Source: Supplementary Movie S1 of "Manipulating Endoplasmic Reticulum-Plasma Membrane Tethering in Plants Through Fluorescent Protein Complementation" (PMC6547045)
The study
The authors express pairs of membrane proteins, tagged with split fluorescent protein halves, in Nicotiana benthamiana leaf cells, and compare where the reassembled fluorescence sits relative to the plasma membrane, the endoplasmic reticulum (ER) and contact sites between the two.

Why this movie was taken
It is the reference recording of the ER marker expressed alone, without any split fluorescent protein pair. Leaf cortical cells transiently express SP-tagRFP-HDEL (red), a red fluorescent protein carrying a signal peptide and an ER retention signal, which labels the ER lumen. Expression is by Agrobacterium infiltration; leaves were generally imaged 3 days later. Single-channel, single-panel live confocal recording, 100 consecutive frames without added intervals. No clock is printed; the methods give about 0.78 frames per second, but a figure legend gives 80 s for a time-lapse series, so the exact frame interval is uncertain. Scale bar 10 µm.

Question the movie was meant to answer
How does the labelled ER network behave over the recording: do its parts keep or change their position and shape, and where?

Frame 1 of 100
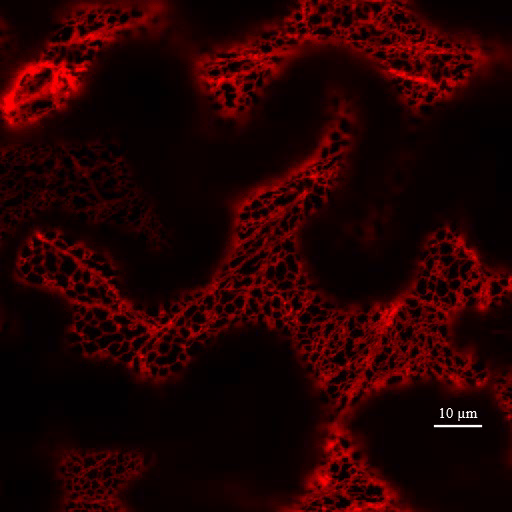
These are probably leaf epidermal cells, seen in an optical section that grazes their outer cytoplasm, a thin layer pressed between the plasma membrane and the large central vacuole. The cortical ER spreads through this layer as one continuous membrane system of tubules, joined at three-way junctions, and small flattened cisternae. SP-tagRFP-HDEL fills its lumen, so the signal reports where ER lumen is, not the membrane itself or its contacts with the plasma membrane. In other plant cells, myosin pulling along actin drives much of the ER's remodelling and streaming, while some junctions stay anchored, some of them at plasma membrane contact sites. The recording asks which parts persist and which move when no split-protein pair is present to tether them.

At the start the network looks intact: in the lobed central cell, tubules enclose polygons of cytoplasm roughly one to a few micrometres wide. Thicker, roughly parallel strands run through the cell's arms, probably ER gathered along actin bundles, and are candidate streaming routes. Finer, denser mesh fills the broad region beside them. A dimmer network in a neighbouring area probably reflects weaker expression or a different depth, and the intense patch near the upper-left edge holds denser or thicker ER. The dark areas may be out of the focal plane or non-expressing cells. One frame cannot yet show which parts are stable.

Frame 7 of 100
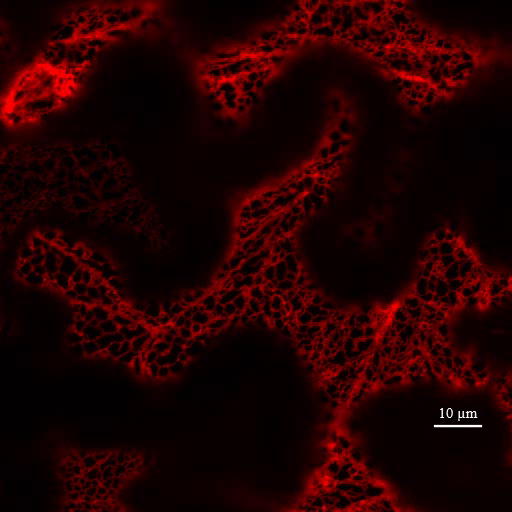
The cortical ER is already remodelling within these first several seconds, but unevenly. In the two outer lobes of the central cell, many polygons and junctions can still be matched to the start, so the mesh there keeps its layout while individual tubules shift slightly. The broad region between the right-hand lobes changes more: ER thickens at the upper end of its diagonal strand, and the fine mesh beside it is redrawn. This fits ER being drawn along actin bundles by myosin, though neither is labelled here.

In the dim neighbouring cell, a thick strand crossing the network gradually loses its straight course and merges into a mesh with wider openings. Its tubules have probably slid and fused into new junctions. In the intense patch, ER spreads into a previously open gap, by local movement or by entering the focal plane. The lumen stays an extended network throughout, so this looks like rearrangement rather than fragmentation.

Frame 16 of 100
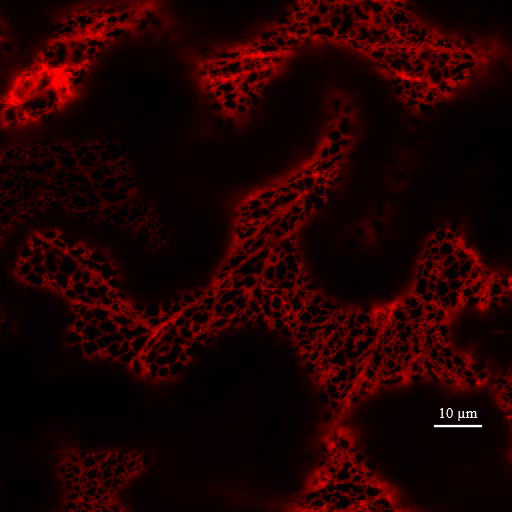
The ER keeps redistributing within the cortex over these nine frames (roughly 7 to 12 s), and its thickened regions prove short-lived. At the upper end of the diagonal strand between the right-hand lobes, the ER accumulation seen earlier shrinks and gives way to finer strands and mesh, so it was probably a passing load of membrane and not a fixed cisterna. Meanwhile, at the base of the left lobe, ER gathers into a thicker, more continuous strand curving toward the central arm, probably along an actin bundle.

In the intense patch, ER changes from a rim around a weaker middle to a dense mass on the side nearer the rest of that cell, while gaps open along its lower edge. Local flow could do this, but ER shifting in depth could too. The dim network keeps rearranging its openings within a nearly constant outline. Many polygons in the outer left lobe still persist, so remodelling and persistence coexist within one cell.

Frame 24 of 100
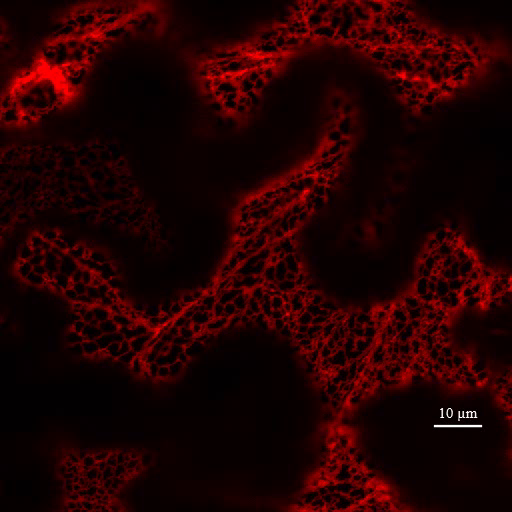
The ER in the intense patch keeps shifting from a dense mass toward a thick rim around an open centre. Over about 6 to 10 s, the gaps at its lower edge widen step by step and merge into an opening several micrometres across, crossed by only a few faint tubules. The dense ER persists on the side nearer the rest of that cell. Because the clearing is progressive, it probably reflects bulk ER flow sideways or in depth. A vacuole or another organelle pressing into the cortex could also displace the ER, and the lumen marker cannot separate these.

In the central cell, the curved strand at the base of the left lobe holds its course, so it is more durable than the passing load on the diagonal strand, whose upper end thins further. ER now thickens locally along the upper arm. The outer left lobe keeps most of its polygons with small adjustments, while the dim network again redraws its junctions: tubules converge on a branched node, which then becomes less distinct.

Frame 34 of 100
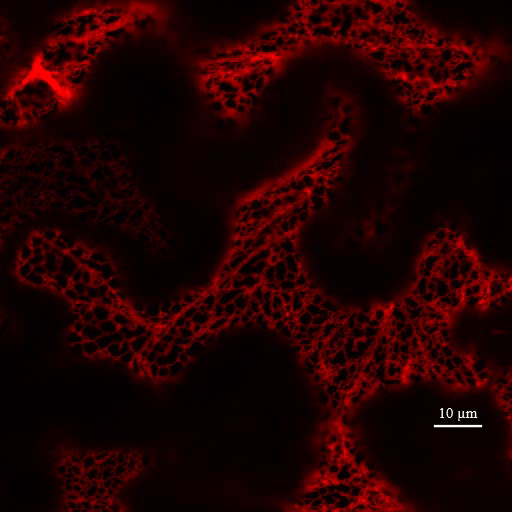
The cortical ER in the intense patch condenses from a broad, thick rim into a compact three-armed strand over these roughly 8 to 13 s. The strand sharpens step by step and stays on the side nearer the rest of that cell, while fine tubules now cross much of the space below it. ER has probably gathered into a cytoplasmic strand along converging actin bundles, though ER shifting in depth could look similar.

In the central cell, ER accumulates along one margin of the upper arm, forming a nearly continuous band just short of the tip, where the network dims. Probably membrane is flowing along this edge, but its direction cannot be read. The diagonal strand between the right-hand lobes loses its single course and gives way to several fanning strands. The curved strand at the base of the left lobe also thins, so its durability was only temporary. Polygons in the outer left lobe still largely persist, making this mesh the steadier part.

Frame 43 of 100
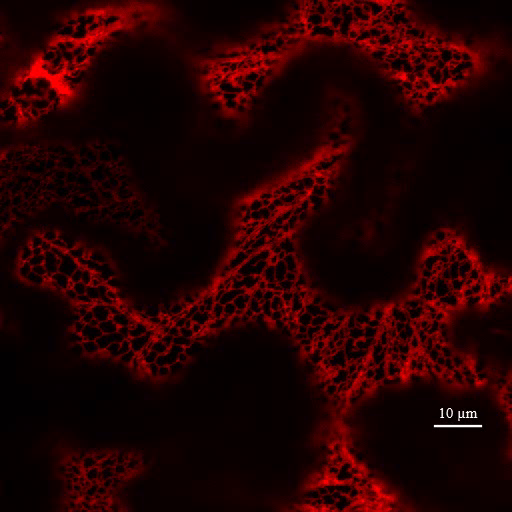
The ER in the broad region between the right-hand lobes settles into a fan of strands, with rebuilding mostly in the mesh between them. Fine tubules there give way to fewer, wider openings, probably as tubules slide, fuse or retract. The convergence point at the upper margin and a thick node near the lower edge stay nearly in place over these roughly 7 to 12 s, while more ER gathers in the node. Their persistence suggests stable actin routes or anchored junctions, but a lumen marker cannot show plasma membrane contacts.

In the upper arm, the ER band along the margin starts to fade toward the tip, while clearer polygons open beside it, so this accumulation is loosening too. In the intense patch, the compact strand keeps its position but broadens, and tubules below it now outline several openings. Polygons in the outer left lobe still mostly persist. The ER strand that ran through the narrow neck toward the lowest lobe, probably part of this same cell, blurs in one step between frames 38 and 39; nearly the whole section changes slightly at that step, so this is probably a small depth shift and not local remodelling.

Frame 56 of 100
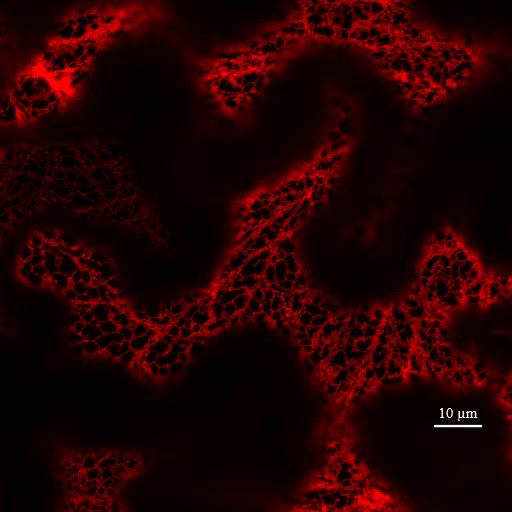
The cortical ER keeps the same split between persistent layout and mobile membrane over these roughly 10 to 17 s. In the outer left lobe, many polygons and junctions still match those seen earlier, so this mesh remains the steadiest part despite small tubule shifts. In the upper arm, the marginal band breaks up further into fine mesh, while the oblique strands beside it largely keep their course, probably along lasting actin bundles.

The broad region keeps its fan and the thick node near its lower edge, but its longest strand becomes less continuous toward the lower end. In the right-hand lobe, a small knot of fine ER, about 3 µm across, stays in place while the gap along its outer side widens into an arch. The knot now looks like a small ring held by a few tubules inside a rounded opening.

In the intense patch, the ER strand narrows and nearly parts midway, then thickens into a compact mass at the same place. ER is probably passing through or collecting at a fixed site, though movement in depth remains possible. The dim network redraws again, with longer, straighter tubules appearing near its lower edge.

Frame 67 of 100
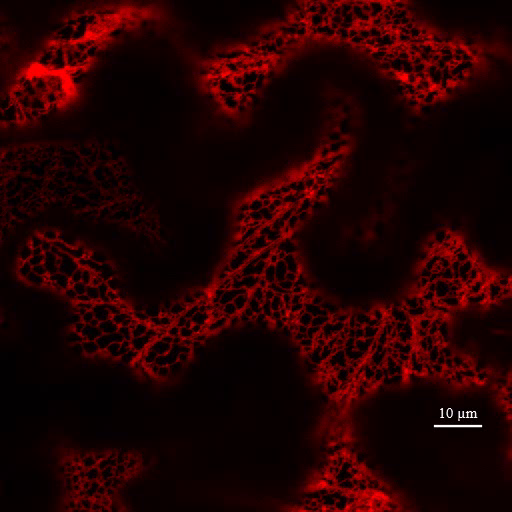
The dense ER in the intense patch changes course over these roughly 9 to 14 s. The thick oblique strand bends within the first few frames into an arch along the upper and outer side, then keeps that form while fine, hazier ER fills the space beneath it. Its upper end stays nearly in place, so only part of my earlier "fixed site" holds. The ER has probably swung sideways with its actin bundles, or been pushed by a moving organelle; ER rising into focus could add to the filling.

In the central cell, the fan's longest strand becomes more continuous again, so membrane probably reloads a lasting route, and the thick node near the lower edge persists. In the right-hand lobe, the small ring of ER keeps its place inside its rounded opening, with only a few tubules linking it to the surrounding network, while openings beside it are redrawn. The oblique strands of the upper arm and most outer left lobe polygons remain recognisable. The straighter tubules near the dim network's lower edge fade within about four frames, and comparable ones can be seen there again toward the end, so ER may be reusing that route.

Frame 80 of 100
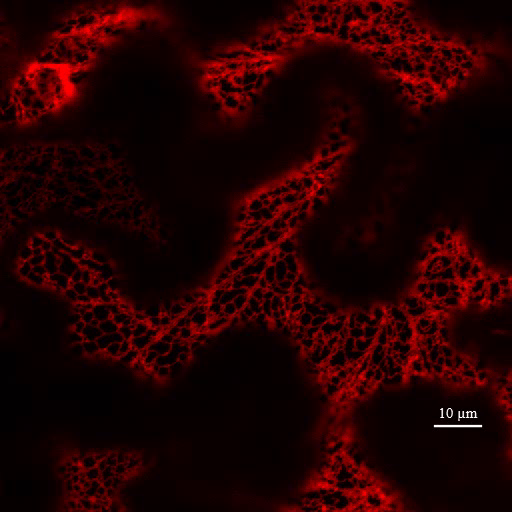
The cortical ER keeps moving membrane along a few strands while much of its mesh holds, and over these roughly 10 to 17 s the thick arch in the intense patch is steadier than the finer ER beneath it. The arch persists, straightening along the top into a more angular bend, while the hazy ER beneath keeps turning over and resolves into openings around a diffuse patch, probably a small sheet or ER just out of focus. The new course may follow a resettled actin bundle, though a neighbouring organelle could also hold the arch there.

In the central cell, the fan's main strands keep their courses, but the thick node near the lower edge fades further, continuing a slow decline since about frame 43, so it probably held a slowly changing membrane load. At the base of the left lobe, the rounded loop divides into smaller polygons, while farther out most polygons remain matchable. The straight strand leading to the tip of the upper arm keeps its course. The right-hand lobe keeps its small ring, and a similar ring appears below it, clear from about frame 75. The dim network again redraws most of its junctions.

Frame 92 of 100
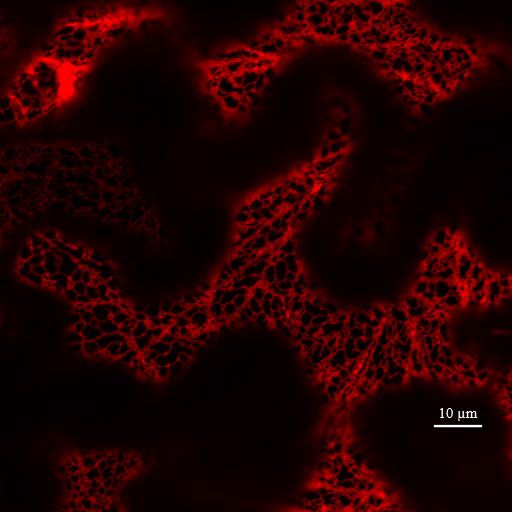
The ER in the intense patch collapses from an arch into a compact mass over these roughly 10 to 15 s, so the arch's steadiness was only a pause. The arch holds for the first few frames, broadens midway, then condenses quickly on the side nearer the rest of that cell, where dense ER has repeatedly gathered. The upper limb thins, and clear openings replace the diffuse patch beneath. ER has probably been drawn along actin toward a recurrent collecting site, though a shift in depth could contribute, and saturated signal hides the mass's internal form.

In the central cell, ER forms thicker strands in the right-hand lobe near the side branch. The upper small ring, in place for some 40 frames or more (over 30 s), merges into hazier mesh only at about frames 89 to 92, as its surrounding gap closes; the lower, newer ring loses its outline over the same interval. The first was thus a lasting structure, the second brief. Toward the base of the left lobe, some polygons open into longer gaps, probably as tubules slide or retract, while the outer tip stays matchable. The fan keeps its course, but its main strand now resolves into parallel tubules. The dim network keeps redrawing.

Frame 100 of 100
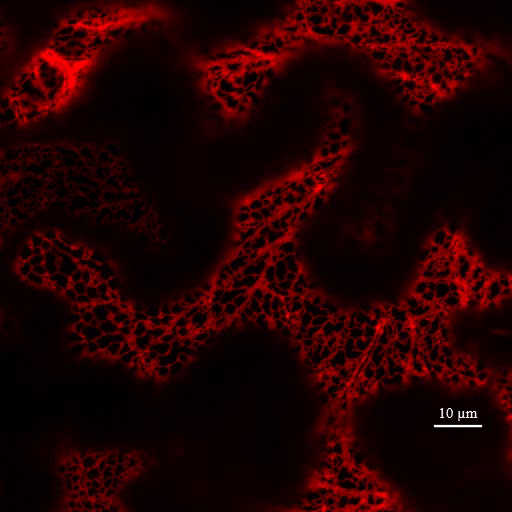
The compact ER mass in the intense patch loosens again over these last roughly 6 to 10 s. It narrows stepwise into a curved band on the side nearer the rest of that cell, while a thick limb re-forms along the upper side and fine tubules cross the opening it borders. This weakens "collapse" as a description: ER there repeatedly gathers and spreads, probably on shifting actin bundles, although changes in depth remain possible.

In the central cell, the fan's main strand keeps its course as a pair of close parallel tubules, with more ER gathered at its upper end. Toward the base of the left lobe, some long gaps become rounder polygons, while the outer tip remains matchable. The right-hand lobe keeps its thicker strands, and the dim network redraws again.

Overall, without a split-protein pair, the ER keeps local layout and several routes while membrane and mesh shift around them; mobility differs strongly between regions and cells.

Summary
The cortical ER is a continuous lumen of tubules, junctions and small sheets, reported by SP-tagRFP-HDEL. In other plant cells, actin and myosin drive much of its movement (PMC4033215), while ER–plasma membrane contact proteins such as SYT1 help keep the polygonal network stable (PMC5100027). Here it remained an extended network for the whole recording (about 80–127 s, depending on the frame interval) but remodelled unevenly.

In the central cell, the outer left lobe kept most of its polygons. In the broad region, the single diagonal strand gave way to a fan by frame 34 (26–42 s). The fan's main routes then lasted to the end, while ER along them thickened and thinned and the mesh between them was rebuilt. The intense patch changed most. Its ER opened into a rim by frame 24 (18–29 s), condensed into a strand by frame 34, arched by frame 67 (53–85 s), compacted by frame 92 (73–117 s) and loosened by frame 100. The dim network redrew its junctions throughout, at a pace closer to the fan's.

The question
The ER does both: parts of its layout persist while membrane and mesh move around them. Pattern correlation 80 frames apart is about 0.77 at the tip of the left lobe and 0.68 in its outer part, 0.53–0.56 in the upper arm, fan and dim network, about 0.45 at the base of the left lobe and in the mesh beside the fan, 0.36 in the right-hand lobe and 0.26 in the intense patch. Persistence is therefore clearest in the outer left lobe, though individual tubules shift there. The fan's strands are stable only from about frame 43 onward. Shape and position change most in the intense patch and the right-hand lobe.

The movie answers the question clearly for this section and timescale, but only partly for cause. It shows no actin or plasma membrane contacts, and slight depth shifts may mimic some changes; one probable shift touches nearly the whole section between frames 38 and 39. In the companion recording of an FLS–StRem1.3 split-protein pair, the reticulate pattern dims but barely moves: the same correlation stays at 0.92–0.94 over 80 frames. That fits a far more immobile pattern when such a pair is present. It follows the protein complexes in different cells, not the ER lumen, so the two movies alone cannot prove that the ER is tethered.

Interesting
1. ER repeatedly gathers on one side of the intense patch, around a changing opening (frames 24, 43, 92, 100). This could mark an actin hub or ER pushed aside by an organelle. The recurrence is fairly certain, the cause uncertain. Test with fast z-stacks, actin and organelle markers, and latrunculin.

2. The outer left lobe's mesh stays matchable while the broad region of the same cell is rebuilt. Anchoring could be denser or streaming weaker there. I am confident of the contrast, but it comes from one cell. Test by mapping tubule persistence across many cells with a contact-site marker such as VAP27 or SYT1, with and without myosin inhibition.

3. A small ER ring, about 3 µm across, sits in the right-hand lobe from about frame 43 to 86 (over 30 s) inside a rounded opening, then merges into the mesh by frame 92; a second ring below it lasts only about frames 75–86. They may have encircled an organelle or been tubule loops, the first perhaps held at an anchored site. Their presence is moderately certain, their meaning speculative. Test by co-imaging Golgi, peroxisomes, mitochondria and a contact-site marker.

